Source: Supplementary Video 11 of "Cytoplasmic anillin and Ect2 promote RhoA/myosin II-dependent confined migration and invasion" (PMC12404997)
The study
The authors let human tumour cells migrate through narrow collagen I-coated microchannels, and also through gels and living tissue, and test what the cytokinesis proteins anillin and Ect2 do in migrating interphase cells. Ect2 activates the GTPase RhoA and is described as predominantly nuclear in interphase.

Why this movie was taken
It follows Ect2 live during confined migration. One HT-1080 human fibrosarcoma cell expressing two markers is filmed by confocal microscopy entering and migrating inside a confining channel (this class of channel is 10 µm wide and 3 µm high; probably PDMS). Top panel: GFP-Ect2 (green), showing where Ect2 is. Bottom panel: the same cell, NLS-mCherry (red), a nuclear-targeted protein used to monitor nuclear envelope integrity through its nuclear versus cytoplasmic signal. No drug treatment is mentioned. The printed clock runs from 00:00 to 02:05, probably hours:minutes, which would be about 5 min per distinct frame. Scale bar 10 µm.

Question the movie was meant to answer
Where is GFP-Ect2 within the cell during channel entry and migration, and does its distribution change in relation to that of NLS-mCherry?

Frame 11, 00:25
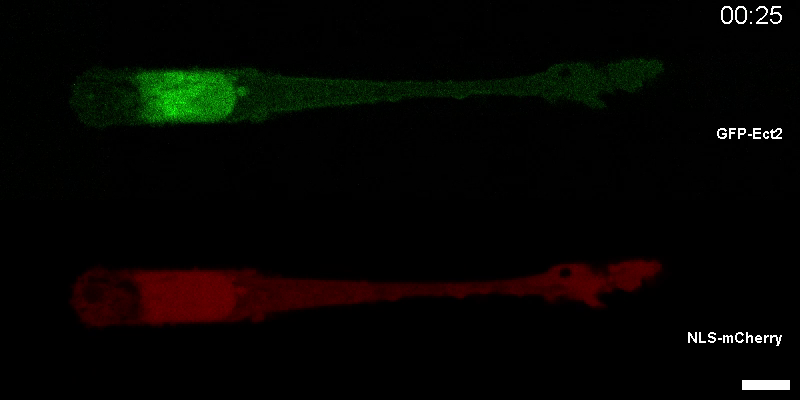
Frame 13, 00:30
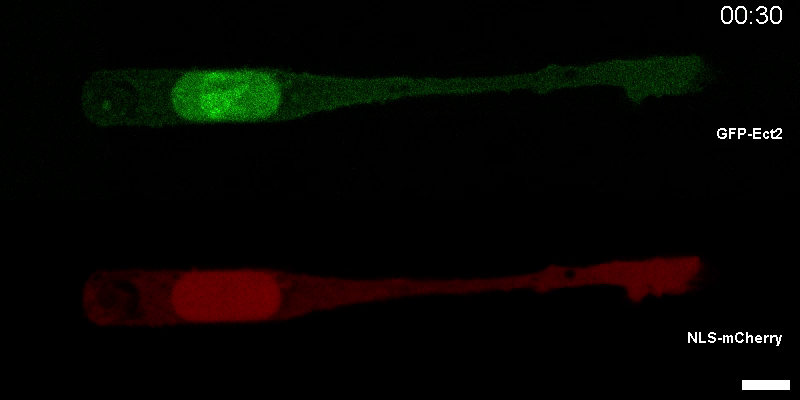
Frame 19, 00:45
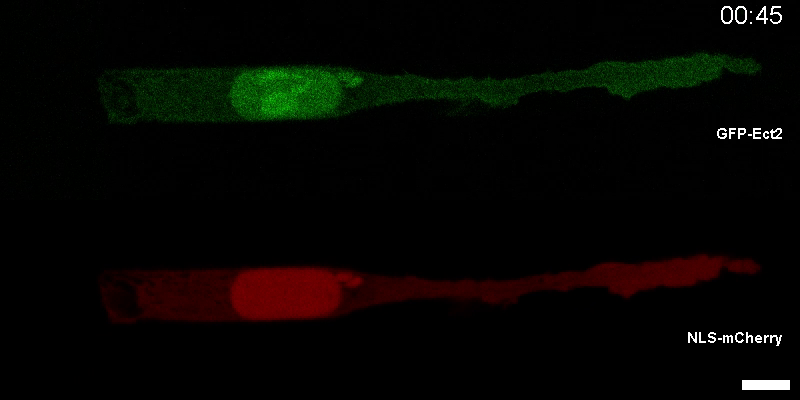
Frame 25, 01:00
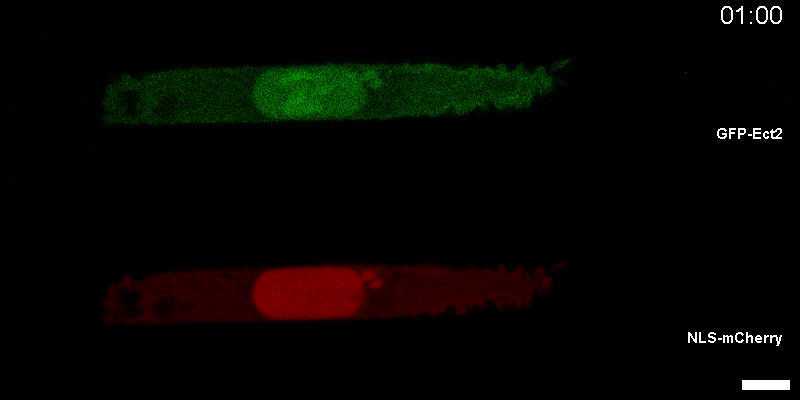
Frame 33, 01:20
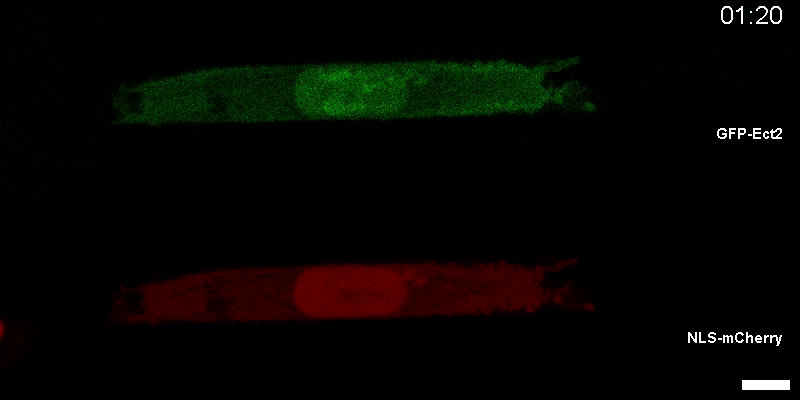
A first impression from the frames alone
Ect2 leaves the nucleus one way while NLS-mCherry leaks and refills repeatedly in the same nucleus. Seen: NLS-mCherry drops in the nucleus and rises in the cytoplasm at about 00:25, 00:40, 01:15, 01:40 and 02:00, refilling each time. GFP-Ect2 drains from the first leak, keeps falling while NLS-mCherry refills, then levels off with no return and no step at later leaks. Known: full-length Ect2 carries its own NLS and is nuclear in interphase, so re-import would be expected after repair. Inference: escaped Ect2 is retained outside (cortical binding, anillin or a masked NLS), its import is slow, or export is active. A brief rupture could then leave a lasting cytoplasmic change that outlives envelope repair.

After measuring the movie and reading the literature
Escaped Ect2 fails to return after nuclear leaks
In one tumour cell squeezed in a narrow channel, a small marker protein leaks from the nucleus and is pumped back several times, while the cell-division protein Ect2 drains out steadily and does not return, a pattern the authors already plot for ten cells.

First, what could not be tested: cause. No movie shows Ect2 in a confined cell that never ruptures, and none follows an inert cargo of Ect2's size. Retention, slow import, slow unbinding and export therefore stay open.

The observation holds in the one Ect2 cell filmed (1 of 1). The file has 26 real time points, 5 min apart. Nuclear NLS-mCherry drops at about 25, 40, 75, 100 and 120 min, with smaller dips at 50 and 65, and refills between. Nuclear GFP-Ect2 falls from 136 to 65 and its N/C from 5.1 to 1.4, near a single exponential. It falls in 20 of 20 intervals, including 14 of 14 in which mCherry is refilling, though only 6 of those 14 exceed 2 SE individually. Whole-cell GFP is conserved while cytoplasmic GFP nearly doubles, so this is movement, not bleaching.

Loss is not concentrated at leaks (p 0.50). The test would have found an extra 30% gated loss in 52 of 60 simulations. Against full independence, loss per gradient tends to slow when mCherry is best refilled, mostly without significance. Both channels also crept up slowly in the front cytoplasm before the first leak, so the onset is imprecise.

The interpretation is partly supported. Constant outflow with weak import fits well; exit only through the mCherry-inferred hole fits worse; both together fit best. Refilling of a small, strongly imported reporter does not prove closure. The simplest account is repeated, incomplete sealing with fast import of the small cargo and slow import of the large one, but constant outflow suits slow unbinding or export as well. A lasting change after true repair has not been shown.

Anillin agrees in 1 of 2 movies. In Video 6 its N/C falls from about 30 to 1.5 while mCherry cycles between about 1.2 and 2.1, although nuclear anillin intensity later rises with total signal. In Video 5, after one main rupture, mCherry N/C recovers 2.3 to 4.5 while anillin stays near 10, with saturated early GFP.

The paper already displays the result. Extended Data Fig. 4c appears to show this cell, and 4d plots 10 cells, with nuclear Ect2 declining or flat while mCherry oscillates. Its text mentions only release. The authors' preprint proposes partial sealing, delayed import through cytoplasmic partners and persistence beyond individual ruptures. Slow reporter recovery is also known in lamin-deficient cells.

So the finding is real but already plotted, and its explanation was offered in the preprint. What remains is a one-cell kinetic detail.

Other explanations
Probabilities overlap, since mechanisms can co-occur; none has been tested directly.

1. Slow release from a bound nuclear pool (about 35%). For: GFP-Ect2 is uneven in the nucleus, mCherry even; the paper infers nuclear retention for anillin, whose exit is delayed up to 20 min in about 60% of cells (Fig. 2m). Against: dim and bright nuclear regions lose GFP together (25th percentile 120 to 55, 95th 177 to 90).

2. Cytoplasmic or cortical retention (about 35%). For: front/rear cytoplasmic GFP rises 1.29 to 1.45 while mCherry front/rear goes 1.48 to 1.25 (ratios). Against: most cytoplasmic GFP is diffuse, and mCherry also has a front/rear difference.

3. Active export or reduced Ect2 import (about 15%). For: constant outflow fits; Ect2 is exported in prophase. Against: mCherry import works, no rounding, and the main cytoplasmic rise coincides with the first leak.

4. Bleaching, focus or display artefact (below 5%). Against: conserved whole-cell GFP, opposite nuclear and cytoplasmic trends. The pre-leak nuclear baseline is weak because the nucleus is crossing the entrance.

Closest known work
Nearest: PMC12404997 (source, opened), Extended Data Fig. 4c,d: the same result for Ect2 at six stages, n = 10. Left as new: only the 5-min kinetics in one cell.

PMC10802709 (authors' preprint, opened): attributes 'sustained cytoplasmic localization' of anillin and Ect2 to frequent rupture and partial sealing, says import back 'may be delayed by their association with cytoplasmic constituents', does not exclude nuclear pores, and says scaffolding may allow persistence 'beyond individual NE rupture events'. This covers the first reader's idea; no kinetics in the passages read.

PMC4962089 (opened): in lamin A/C-deficient cells an NLS reporter recovers with half-times of about 13 and 67 min; slow recovery is attributed to poor resealing or simultaneous leakage. Same principle, one cargo, no Ect2.

PMC3763371 (opened): Ect2 exported in prophase; cytoplasmic Ect2 rounds interphase cells. Same protein, no rupture.

PMC5262636 (DNA repair factors; cited by the preprint) and PMC6219729 (recalled lead): not readable here, so not used as evidence.

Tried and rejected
Bleaching or focus as the cause: rejected. Ect2 steps locked to leaks: none (p 0.50), and the test has power, weaker for late gating at 50% (42 of 60). Coupling to mCherry level: suggestive, mostly not significant. Hole-only exit: worse fit than constant outflow at all four assumed import rates. Frames 1-9 were excluded from fits because segmentation fails at the entrance. Video 5 as a single-rupture control: limited, up to 79% of nuclear GFP pixels saturated early and a further leak near the end. A check failed on a formatting error and was rerun as a check.

